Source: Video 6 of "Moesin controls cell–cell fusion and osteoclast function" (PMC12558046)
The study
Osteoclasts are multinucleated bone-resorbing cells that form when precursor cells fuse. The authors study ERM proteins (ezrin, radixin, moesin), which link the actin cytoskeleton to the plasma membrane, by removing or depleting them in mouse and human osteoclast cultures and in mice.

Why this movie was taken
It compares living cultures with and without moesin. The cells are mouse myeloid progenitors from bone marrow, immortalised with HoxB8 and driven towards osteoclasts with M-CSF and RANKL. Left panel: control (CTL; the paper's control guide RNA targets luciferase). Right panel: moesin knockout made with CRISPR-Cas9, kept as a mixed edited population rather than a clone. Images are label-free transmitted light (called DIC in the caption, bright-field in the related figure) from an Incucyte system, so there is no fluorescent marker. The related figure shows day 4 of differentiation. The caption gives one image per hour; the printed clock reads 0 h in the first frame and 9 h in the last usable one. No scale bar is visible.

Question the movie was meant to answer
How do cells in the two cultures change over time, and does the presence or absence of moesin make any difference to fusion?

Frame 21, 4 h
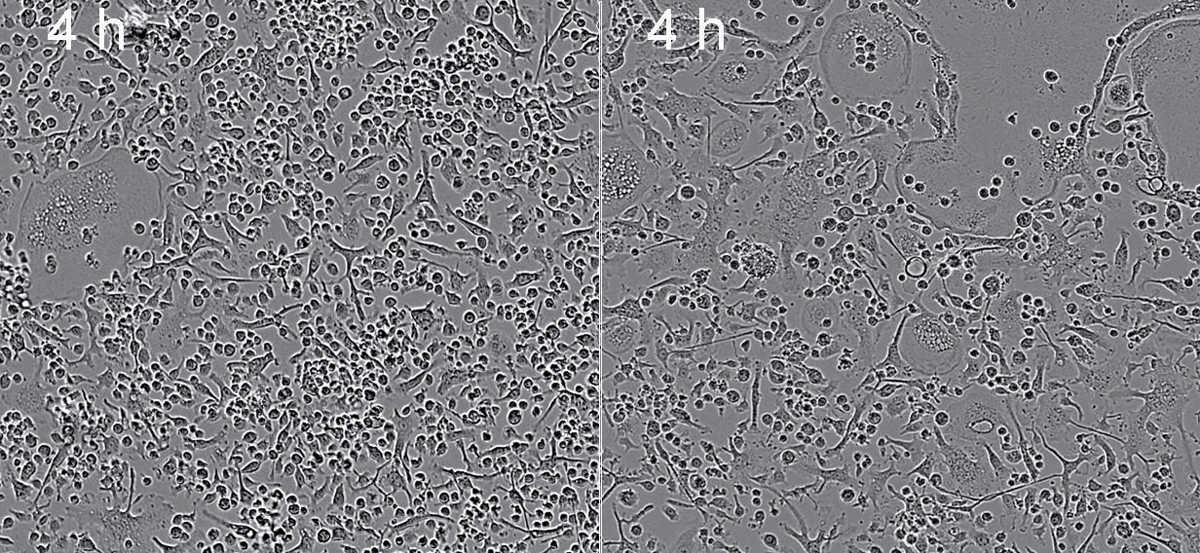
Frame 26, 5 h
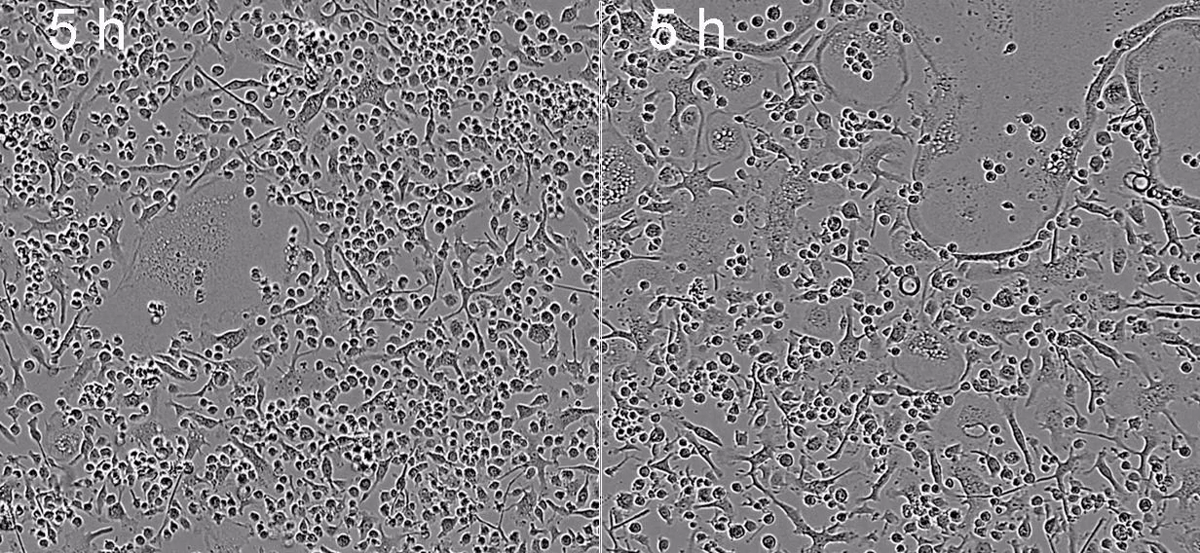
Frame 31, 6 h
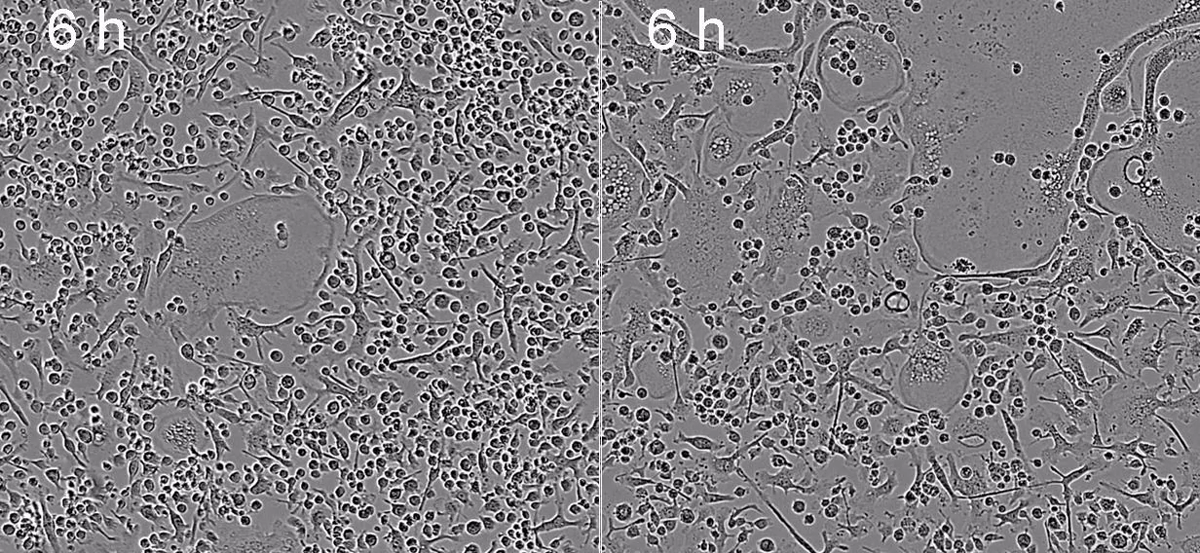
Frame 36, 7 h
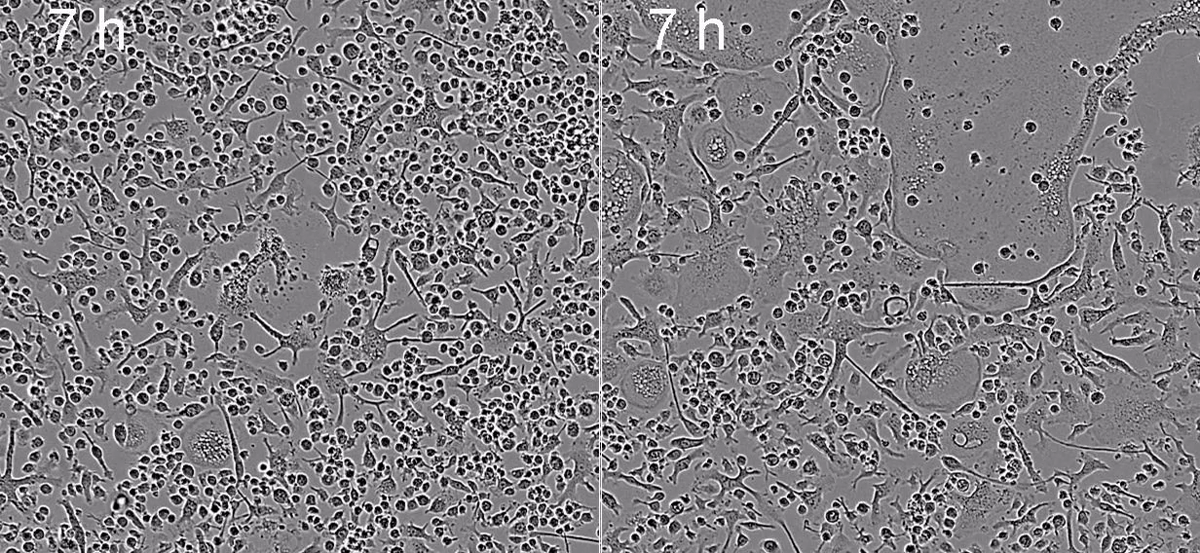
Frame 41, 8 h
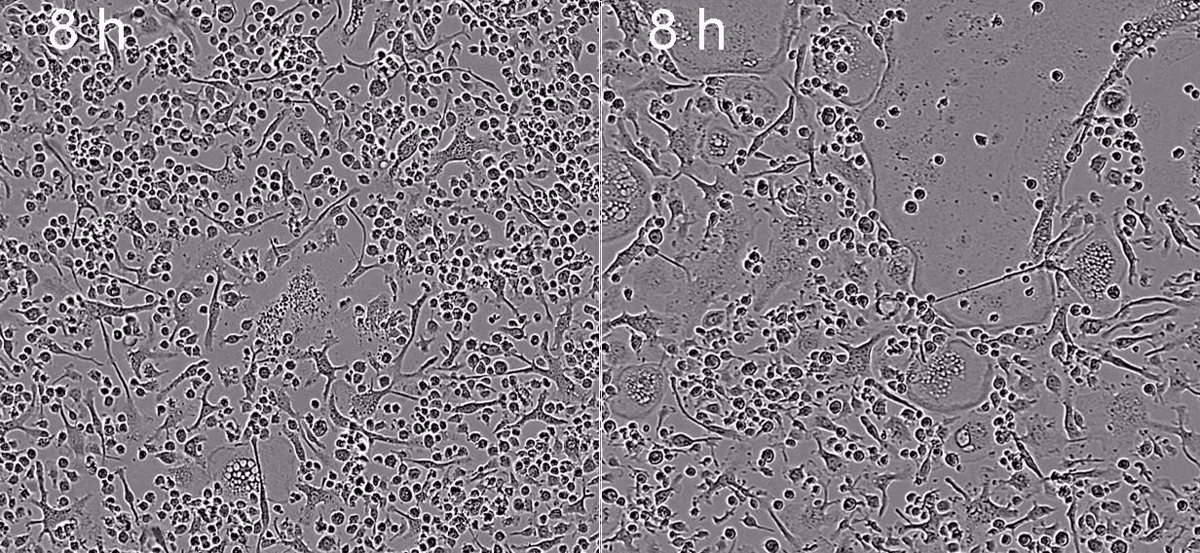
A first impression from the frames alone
Control giant loses its visible inner bodies over two hours, collapses within one, and its remains then flatten again. Seen: at 4 h the giant holds many distinct round bodies (nuclei or vacuoles). At 5 h they are finer and flatter, and at 6 h they have nearly vanished although the margin is still smooth and convex. At 7 h the lamella is gone, leaving granular masses and scattered fragments. At 8-9 h a granular mass is still attached and has flattened. Inference: the fading may be a pre-collapse state in which the cell thins to its limit or its nuclei change, and the later flattening suggests a surviving piece rather than a corpse. Osteoclast fission into smaller living cells has been described in vivo; a collapse with a readable warning sign and partial recovery is not covered by the background.

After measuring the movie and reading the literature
A giant bone-eating cell fades, then breaks down
One giant osteoclast in the control culture lost most of its visible granules over two hours and broke down within the next hour, but the only other control giant followed swelled its granules before it vanished, so fading is not shown to be a warning sign.

What cannot be tested comes first. There is no death dye, no nuclear marker and only one image per hour, so death, nuclear change and recovery are all inferences.

What is seen is one event. A giant osteoclast is visible in the control culture from 4 h. Each clock hour is one picture repeated about five times, so the event rests on six images. The field shifts every hour; after correcting this, the left granular mass at 7-9 h sits where the giant's granules had been. Granule contrast fell from 20.9 to 14.3 to 12.2 at 4, 5 and 6 h, and bright-spot area from 9.2% to 1.9%. Precursors around it kept their contrast (34.6, 37.0, 36.2), although their fine detail dipped slightly at 5 h, so a small focus change then is possible. A height or focus change in this cell alone is open. At 7 h its margin was gone, leaving a granular band, scattered dots and a separate round mass. By hand-drawn outline the band covered 25% more area by 9 h; the round mass covered 42% more at 8 h and was a small faint patch at 9 h.

The warning-sign reading is not supported by the count: 1 of 2 control giants faded before loss. The other swelled bright vacuoles, contrast rising from 26 to 51 over two hours, and was not found at 9 h. Two of two knockout giants followed lasted to 9 h; one kept steady granules, and one stayed sparsely granular while its outline shrank. Such small numbers cannot establish or exclude prediction. Ring-like bodies, possibly nuclei, became visible at 5 h, so the nuclei were not shown to fade. Thinning to a limit is weakened because traced area rose at 5 h and fell back at 6 h while fading went on, with the caution that part of the margin is faint.

The likeliest account is terminal breakdown of an overgrown cell. Survival of a piece is a fair rival, because the round mass spread with a smooth edge and published fission products can round up and re-attach. Handling damage cannot be ruled out.

The paper's Fig. 2C marks this giant at 6 h and shows the 9 h control field without it; the passages read do not discuss its loss. Death of giant osteoclasts in culture is well known, the nearest opened paper being PMC2330067. What is left as new is a single sequence of fading before breakdown, which is why I score it low.

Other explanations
1. Retraction or fission with living pieces (about 25%). For: two separate masses at 7 h; the right one spread into a thin patch with a smooth convex edge by 8 h; fission and re-attachment of rounded, partly detached products are published in vitro (PMC3349023). Against: no connecting tubes or directed movement seen at hourly sampling, many loose dots, and the right patch was smaller and fainter by 9 h.
2. Mechanical peeling or detachment, for instance from plate movement (about 10%). For: the field shifts every hour. Against: neighbours stay attached.
3. Other causes, about 5%.
Separate question, identity of the right mass: it may be a different cell that moved in. Nothing like it is visible at that place at 6 h, but one image per hour cannot exclude it.
Fading as whole-field focus loss: not supported (ring contrast kept), though a slight 5 h focus change is possible. Local focus or height: open.
Thinning to a limit: weakened, since traced area fell back at 6 h while fading continued, subject to the faint margin.
Nuclear change: not testable.

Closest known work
Nearest: PMC2330067 (opened by passages). RAW264.7 and mouse marrow cultures; osteoclasts appear at days 4-5 and die in waves, with distorted shape, absent nuclei and unclear periphery. Same: loss of giant osteoclasts in culture at a similar age. Differs: fixed samples, not an hourly sequence of one cell.
PMC3349023 (opened by passages): live imaging of mouse and rabbit osteoclasts; fission, compartments with apoptotic nuclei, and rounded, partly detached products that re-attach and fuse. Differs: break-up through thin tubes; no granule fading in the passages read.
PMC10703810 (opened by passages): on plastic, osteoclasts enlarge by fusion until apoptosis. Differs: fluorescence counts, no fading described in the passages read.
PMC7938889 (opened by passages): osteomorph fission in vivo and in vitro, laser-induced apoptosis as contrast. Differs: motile daughter cells tracked with reporters.
PMC8182410 (opened by passages): oversized SNX10-mutant osteoclasts are short-lived and called fragile. Differs: mutant cells, collapse not followed in the passages read.
Left as new: one hourly sequence of granule fading before breakdown, n = 1.

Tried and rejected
Stage shift bringing in another cell as the left mass: rejected by registration. Whole-field defocus: not supported by ring contrast, with the 5 h detail-ratio dip noted. Granule-pattern persistence to tell living from dead remains: uninformative, since ordinary cells also score near the null. Second control giant having moved to a vacuolated cell about 100 px away at 9 h: unlikely from its small earlier motion, not excluded. Disc readings in the upper knockout giant (14.6-41.3): not used, because floating cells or the margin enter several discs. Knockout round granular masses at 3 h and 4 h as a repeat of rounding then flattening: not accepted, because the 4 h mass lies about 94 px from where the measured 3-4 h knockout shift puts the 3 h one; the 4 h mass was not found at 5 h. Some lamella readings at 6, 8 and 9 h included floaters or debris and were not used.

